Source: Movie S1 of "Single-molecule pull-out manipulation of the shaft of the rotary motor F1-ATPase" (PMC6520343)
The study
The authors work with purified single molecules of the rotary motor F1-ATPase (α3β3γ subcomplex from thermophilic Bacillus PS3), not cells. The α3β3 cylinder is fixed to Ni-NTA glass by histidine tags, and a streptavidin-coated polystyrene bead, about 0.8 µm wide, is attached to the biotinylated γ shaft. They use optical trapping to put load on the shaft along the optical axis (z), away from the glass, and track the bead in three dimensions.

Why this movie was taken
It is a typical example of one bead recorded with the optical trap off and on. It is bright-field and grey-scale; there is no fluorescent marker. A prism splits the image, so the upper and lower spots are two views of the same bead; their relative sideways shift reports its height. The clock at top left appears to be minutes:seconds, running from 00:00 to 00:17. Coloured text at the bottom is an added label. No scale bar is visible in the frames checked. The nucleotide used for this example is not stated.

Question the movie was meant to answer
How do the position and motion of a bead attached to the motor shaft depend on load from the optical trap?

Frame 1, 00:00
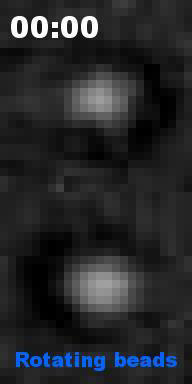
A single F1-ATPase motor is at work here, far too small to see, and it is reported only by the bead it carries. Its α3β3 cylinder is held to the glass by histidine tags, and the γ shaft sits in the central cavity with its protruding end linked to the bead through biotin and streptavidin. From other work, the three catalytic β subunits bind ATP, hydrolyse it and release products in turn. Their bending and opening push γ around in 120° steps, counterclockwise seen from the shaft side, and each turn uses three ATP. Little is known from these frames about what keeps γ seated; contacts deep in the cavity and around its exit are likely candidates. Pulling the bead away from the glass tests how firmly the shaft is held and whether the motor can still turn under that load.

At the start the label calls the bead rotating, so the motor is presumably active and the trap probably off, though one still frame can show neither. Both prism views hold one compact bead image, nearly aligned sideways, which gives a starting reference for height rather than an absolute value. Later frames must separate directed turning from tethered Brownian wobble.

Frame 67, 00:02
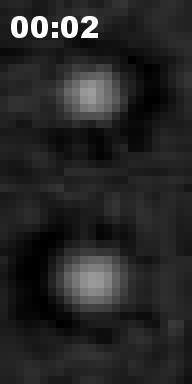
The γ shaft is turning steadily in one direction with little or no upward pull, carrying its off-axis bead around a circle. The bead's centre keeps about three quarters of a camera pixel from a fixed axis and avoids the middle of its path. It completes about five and a half net turns in the first 2.2 s, some 2.5 turns per second, with only rare, small backward steps. The two prism views keep the same sideways offset throughout, so the bead stays at one height, as expected if γ remains seated in the α3β3 cylinder.

Tethered Brownian wobble would wander both ways and would not add up to net turns, so this is directed rotation, most simply driven by ATP hydrolysis in the β subunits. It runs counterclockwise as displayed, the direction known for hydrolysis when the motor is seen from the shaft side [PMC9120768], although the microscope's image orientation is not stated. At three ATP per turn, this speed would use roughly seven ATP per second.

Turning a 0.8 µm sphere in water this fast takes, by my estimate, about 25 pN·nm, and more beside the glass. That is the same order as the motor's known torque of about 40 pN·nm [PMC9120768], so viscous drag probably sets much of the speed. At this frame rate, separate 120° steps are not clearly resolved.

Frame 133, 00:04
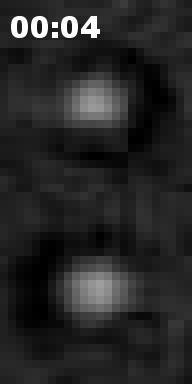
The γ shaft stays seated in the α3β3 cylinder and keeps turning its bead the same way, with no response to upward load yet. The bead adds about 4.4 turns in these 2.2 s, an average of two per second, on the same small circle. The sideways offset between the prism views holds steady, so the bead shows no rise.

The speed is uneven: the bead slows for about a third of a second around 3.3-3.6 s, then goes on in the same direction. In other work, F1 pauses when MgADP stays trapped in a catalytic site, often for many seconds. A slowing this short is more likely thermal fluctuation, a brief catch on the glass, or a short chemical wait, and the movie cannot choose between them. No lasting pause appears, so the β subunits are still cycling. This stretch completes most of the low-load baseline for comparison with trapping.

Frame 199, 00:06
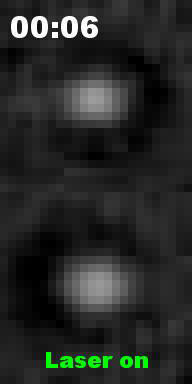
The optical trap catches the bead and ends its circling at once, so the γ shaft can no longer turn it around the motor. Until about 5.6 s the bead goes on turning at about two turns per second, making some 12 net turns since the start. Within one or two frames of "Laser on", its centre jumps inward from the circle to within a small fraction of a camera pixel of the rotation axis and stays there.

The inward move matters. A motor pausing with trapped MgADP would leave the bead somewhere on its circle, whereas a bead drawn onto the axis is being held by an outside force. From other work, F1 produces about 40 pN·nm of torque [PMC9120768]. On a bead swinging tens to hundreds of nanometres off axis, this is a sideways force of at most a few piconewtons, which a trap can resist. The β subunits are therefore probably stalled mechanically, not chemically inactivated. With the bead on the axis, though, its position no longer reports the angle of γ, so a bead spinning in place could not be seen.

The two views keep their sideways offset, so the bead has not measurably risen and γ apparently remains seated. The label does not give the force.

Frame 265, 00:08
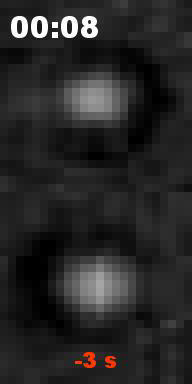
The bead stays held over the motor's rotation axis, and γ still appears seated in the α3β3 cylinder. For about two more seconds, three since trapping, the bead's centre varies by less than a tenth of a camera pixel, roughly a tenth of the radius it circled before. It never moves back out toward that circle, so the motor is not swinging the bead against the trap. This keeps mechanical stalling as the likeliest reading, although the shaft's angle itself cannot be read from an on-axis bead.

The sideways offset between the views flickers without a trend, so no rise is detectable; nanometre-scale stretching or tilting would be missed. If the trap is pulling upward, the γ-α3β3 contacts, the His-tag anchors and the biotin-streptavidin links are all bearing the load together. In other single-molecule systems, such bonds fail by thermally activated escape, so a hold lasting seconds does not prove lasting stability. The "-3 s" label seems to count down to a further step, but the motor shows no change yet.

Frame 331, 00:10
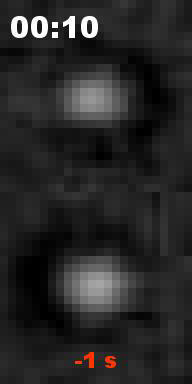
The motor shows no new response: the bead remains held close to the rotation axis and γ is apparently still seated in the α3β3 cylinder, now more than five seconds after the trap came on. The bead has shifted sideways by only about two tenths of a camera pixel, which slow drift of the glass or trap could explain. The sideways offset between the views stays constant, so there is no sign of gradual withdrawal of the shaft at this resolution.

The label has run from "-3 s" to "-1 s", confirming a countdown, but the authors added it knowing what follows; the bead's height gives no warning. If the load is steady, that fits a shaft waiting for a chance thermal crossing of an energy barrier rather than sliding out bit by bit, though a planned trap change would look the same beforehand. In other work, F1 held still by magnetic tweezers can still bind and hydrolyse ATP and resume turning on release, so the β subunits here may remain chemically competent.

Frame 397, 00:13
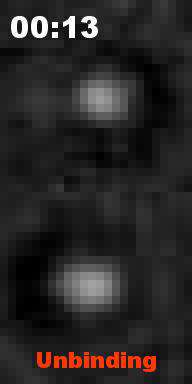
The linkage holding the bead to the glass has probably just given way under the trap's upward load, most interestingly by γ coming out of the α3β3 cylinder. At about 11.7 s, six seconds after trapping began, the prism views shift in opposite sideways directions, changing their offset by about two camera pixels within two frames, or less than a tenth of a second. Sideways travel would move both views together, so the bead has changed height, presumably upward along the pull. Its sideways position changes hardly at all.

The offset then stays at its new value for a second and a half, as expected if the freed bead is held at a higher equilibrium position in the trap. No creep precedes the step, which fits thermally activated escape. One frame during the step has an in-between offset; it may be the camera blurring the move, or an extraction intermediate too brief to tell.

"Unbinding" is the authors' label; the bead's height alone cannot show which link failed. Loss of the His-tag anchors or biotin–streptavidin links would look similar, as could a long tether stretching. Lowering the load could test whether the bead returns to the motor and turns again.

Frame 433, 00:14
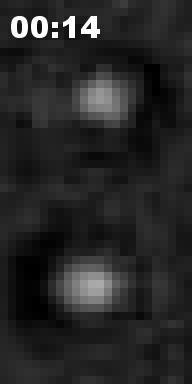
The bead shows no new event: it stays at its raised height for roughly another second. The offset between the prism views flickers by less than a camera pixel, neither returning to its earlier value nor growing. The linkage has therefore not re-formed at its original height, and no slow stretching is detectable. This fits a released bead resting where the trap's forces balance, although a tether stretched to its limit could also sit still. The small sideways wander probably reflects confinement by the trap and says nothing about motor activity.

If γ did come out, it is probably still on the bead, leaving an empty α3β3 ring on the glass. In other work, high-speed AFM showed that immobilised rings without γ still change β conformation in sequence with ATP. In solution, however, nucleotide can make thermophilic α3β3 fall apart, so whether such a ring could accept γ again is uncertain.

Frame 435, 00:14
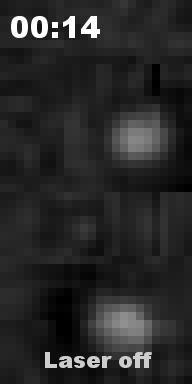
The bead is now almost certainly free of the motor, because releasing the trap does not bring back the turning seen before. As "Laser off" appears, both prism views first shift by about one camera pixel, then move together by nearly six along one diagonal in a single frame, many times the radius of the earlier circle. Their sideways offset stays near its raised value, so the bead has not dropped back to its starting height.

A seated γ, or protein links only nanometres long, could not allow this excursion, which weakens the earlier stretched-tether alternative. The distance is about one width of the bead's image. A 0.8 µm bead diffusing freely in water typically moves only about a quarter of a micrometre in one such frame, and less beside the glass. Thermal motion alone is therefore an unlikely explanation. A kick as the trap switched off, a brief flow or a stage movement probably added to it, and the movie does not say which.

The motor is therefore disconnected, but whether γ left the α3β3 ring or another link broke remains unresolved.

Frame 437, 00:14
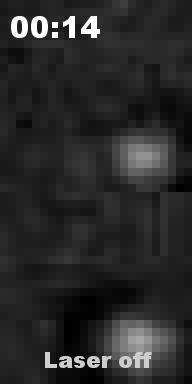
The bead remains loose from the motor and moves in height as well as sideways. Both prism views first travel together by about three camera pixels, then by only about one. The sideways offset between them also shrinks by roughly one pixel over these two frames, so the bead has probably come down about half of the way toward its starting height.

Without the trap's upward pull, nothing holds the bead high. Gravity alone would lower it only slowly, so a thermal fluctuation probably did most of this.

A partial descent does not mean the linkage has re-formed, and the bead is still well to the side of its old position. If γ is on the bead, it would have to find its own α3β3 ring and enter the cavity in the right orientation, which is improbable so quickly. The brief slowing could be chance, or stronger drag or contact near the glass. No turning resumes.

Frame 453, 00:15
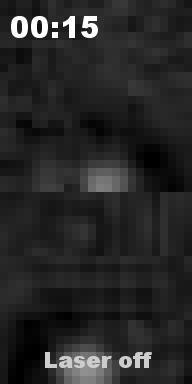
The bead stays unlinked from the motor, and Brownian motion now carries it up and down as well as sideways with no return to a fixed point. Over about half a second, the sideways offset between the prism views repeatedly widens and narrows by roughly one to two camera pixels. It ends wider, so the bead is probably raised again; the partial descent in my last note was a passing fluctuation. Lasting adhesion to the glass or renewed docking of γ in its ring is now less likely.

In the plane, the bead wanders over about three pixels along each axis, twice the width of the circle it once turned, and well away from that circle. Then both views move together by more than four pixels within less than a tenth of a second. No circular path is recovered, and a seated γ would not permit such steps. Water molecules striking the bead, rather than ATP hydrolysis in the β subunits, can account for this motion, though a little flow remains possible.

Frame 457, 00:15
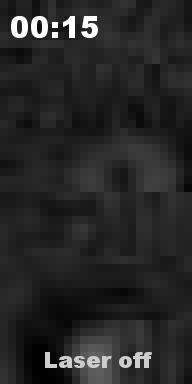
The freed bead now wanders well away from the glass, so nothing of the motor is holding it. Within little more than a tenth of a second, the sideways offset between the prism views widens by several camera pixels, the upper image moving far more than the lower. Both images also dim, and the upper one spreads into a broken ring with a dark centre, as expected for a bead leaving focus. The widening continues the direction seen at unbinding, so the bead is probably rising. The ring shape makes the exact height uncertain.

With the trap off, and polystyrene slightly denser than water, thermal collisions are the likeliest lift, though upward flow could help. As the bead climbs, hydrodynamic drag from the glass weakens, making diffusion easier. Renewed docking of γ is now very unlikely. The escape still does not show whether γ rides on the bead or another link failed.

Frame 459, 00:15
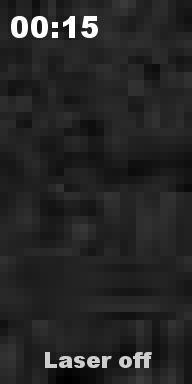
The freed bead leaves the observed volume, so the movie loses its only reporter of the motor. Within about a tenth of a second the lower bead image slides past the edge of the view. The upper ring breaks down to a faint patch on the same side it was heading, then neither image can be recognised, even after brightening. The shared direction points to sideways travel, while the fading fits further defocus; with so little image left, height can no longer be read.

A 0.8 µm bead in water typically diffuses a few tenths of a micrometre in this time, so thermal motion is enough, though flow could have helped. No nanometre-scale protein link could allow this escape.

The α3β3 ring presumably remains on the glass, possibly without γ, unless its His-tag anchors were what failed. The bead's disappearance says nothing about whether any remaining β subunits still hydrolyse ATP.

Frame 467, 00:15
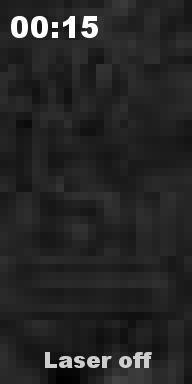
The motor gives no readable signal over this fraction of a second, because the bead stays out of view, probably just outside it. Neither prism view regains a recognisable bead or ring, but dark shading persists at the lower edge and at the matching edge of the upper view, where the bead left. In the last sample a weak brightening joins it in both places. A defocused bead just outside, with its outer fringes reaching in, would do this; the paired places make uneven background less likely, though no position can be tracked. One small, faint spot holds its place throughout, which a free bead would not do, so it is fixed background.

The absence of the bead image fits a bead untethered from the motor and still diffusing in three dimensions. Nothing pulls it back with the trap off, and the chance that γ finds its own α3β3 ring again is small. A return into view remains possible by diffusion alone, and would not by itself mean rebinding. The state of the α3β3 ring, and which link failed, remain unknown.

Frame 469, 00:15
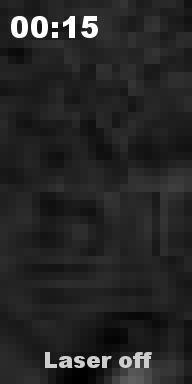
The freed bead briefly edges back into view, so it has been lingering close by, but it gives no sign of the motor. Over these few samples a bright patch at the lower edge and a matching one at the edge of the upper view both strengthen to about three times the strongest background flicker. They become as bright as the bead's blurred image was just before it left, and each is bordered by a dark fringe. The rest of each image stays outside, so no whole ring or centre can be measured and height cannot be read with confidence.

This is expected of Brownian motion, which often retraces its path over short times. It does not mean that γ is returning to its α3β3 ring: the bead reappears several bead-image radii from the motor, and nothing guides the shaft back. The small faint spot still holds its place, supporting the reading that it is fixed background rather than the bead.

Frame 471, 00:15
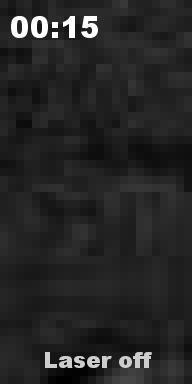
The freed bead is slipping out of view again, and the motor still gives no readable signal. The bright patches at the lower edge and at the matching edge of the upper view both weaken together by about two fifths, while their dark fringes remain. Two views fading in step is what one moving, defocused bead would produce, whereas uneven background would have no reason to change.

The bead is therefore still wandering just outside the observed area, where Brownian motion could easily keep it for such a short time. With the trap off there is no force to draw it back, and nothing here suggests that γ is re-entering its α3β3 ring. Whether γ left with the bead, and whether the β subunits remaining on the glass still cycle, cannot be read from this view.

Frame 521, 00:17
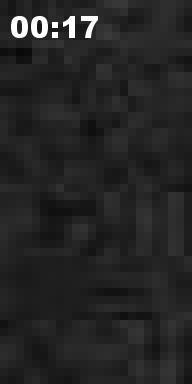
The freed bead lingers just outside the observed area for a few tenths of a second, then diffuses out of reach, ending any readout of this motor. The paired bright patches at the lower edge and at the upper view's edge sink into the background by about 15.7 s. Dark fringes shift along those edges a little longer and are gone at about 16.0 s. The small fixed spot stays, as background should.

Over the last second or so nothing brings the bead back, as expected for Brownian motion without a trap or protein link. The label disappears, but no sign of trapping follows.

Across the movie, the bead circled steadily in one direction at low load, was pulled onto the rotation axis and held there by the trap for six seconds, then stepped abruptly away from the glass. This fits γ being pulled from α3β3 after resisting load for seconds, but another link could have failed, and one example gives no force threshold.

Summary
F1-ATPase turns its γ shaft through ATP-driven shape changes in the β subunits of the α3β3 cylinder, according to other work. Here the motor is invisible and is reported only by its bead. From 00:00 to 5.6 s the bead circled in one direction at steady height, about 12 net turns at some 2.2 turns per second, so γ was seated and driving it. When "Laser on" appeared (5.6 s), circling ended within a frame or two: the bead was drawn onto the rotation axis and held there, probably because the trap resisted the motor's torque. It kept its height for six seconds without creep. At about 11.7 s it changed height within two frames, presumably upward, so some link between bead and glass had probably failed; γ leaving α3β3 is the most interesting candidate. After "Laser off" at 14.4 s the bead jumped well away, faster than thermal motion alone would easily explain. It then wandered in all three dimensions, defocused and left view at about 15.3 s. It edged back into view briefly at about 15.6 s, then was gone by 16.0 s. No turning resumed.

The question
The movie answers partly. With the trap off, the bead turned steadily around a fixed axis (00:00 to 5.6 s). With the trap on, it first stayed at the same height but was held on that axis without circling (5.7 to 11.7 s), then stepped to a new height and stayed there (11.7 to 14.4 s). Turning the trap off did not restore the first state: the bead wandered away (14.4 to 15.3 s). The linkage therefore withstood the load for six seconds before failing. The movie does not give the force, so it shows no graded dependence or threshold. Nor does it show which link broke, and it is one bead.

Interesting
1. Circling ended as the trap came on, before any detectable rise, and the bead moved to the centre of its circle. A coincidental MgADP pause would have left it on the circle, so mechanical stalling by the trap is much the likelier cause. Fairly sure that the trap did it; less sure that γ was truly still, since an on-axis bead hides its angle. Test: use a bead with a visible mark or a bead pair, and release the trap before detachment to see whether turning resumes at once.

2. Detachment took less than a tenth of a second after six seconds of holding, without visible creep. This fits thermally activated escape over a barrier, but the force history is unknown and brief intermediates could be missed. Low to moderate confidence. Test: measure lifetimes at several constant forces with faster tracking, comparing nucleotide states and γ mutants or truncations.

3. The bead did not rebind after release. Spontaneous re-entry of γ into its ring may be rare, but the bead was displaced sideways at once, stayed nearby for under two seconds, and may not have carried γ. Low confidence. Test: label γ and α3β3 with different fluorophores to see where each remains, then hold the bead over the ring and look for renewed rotation.

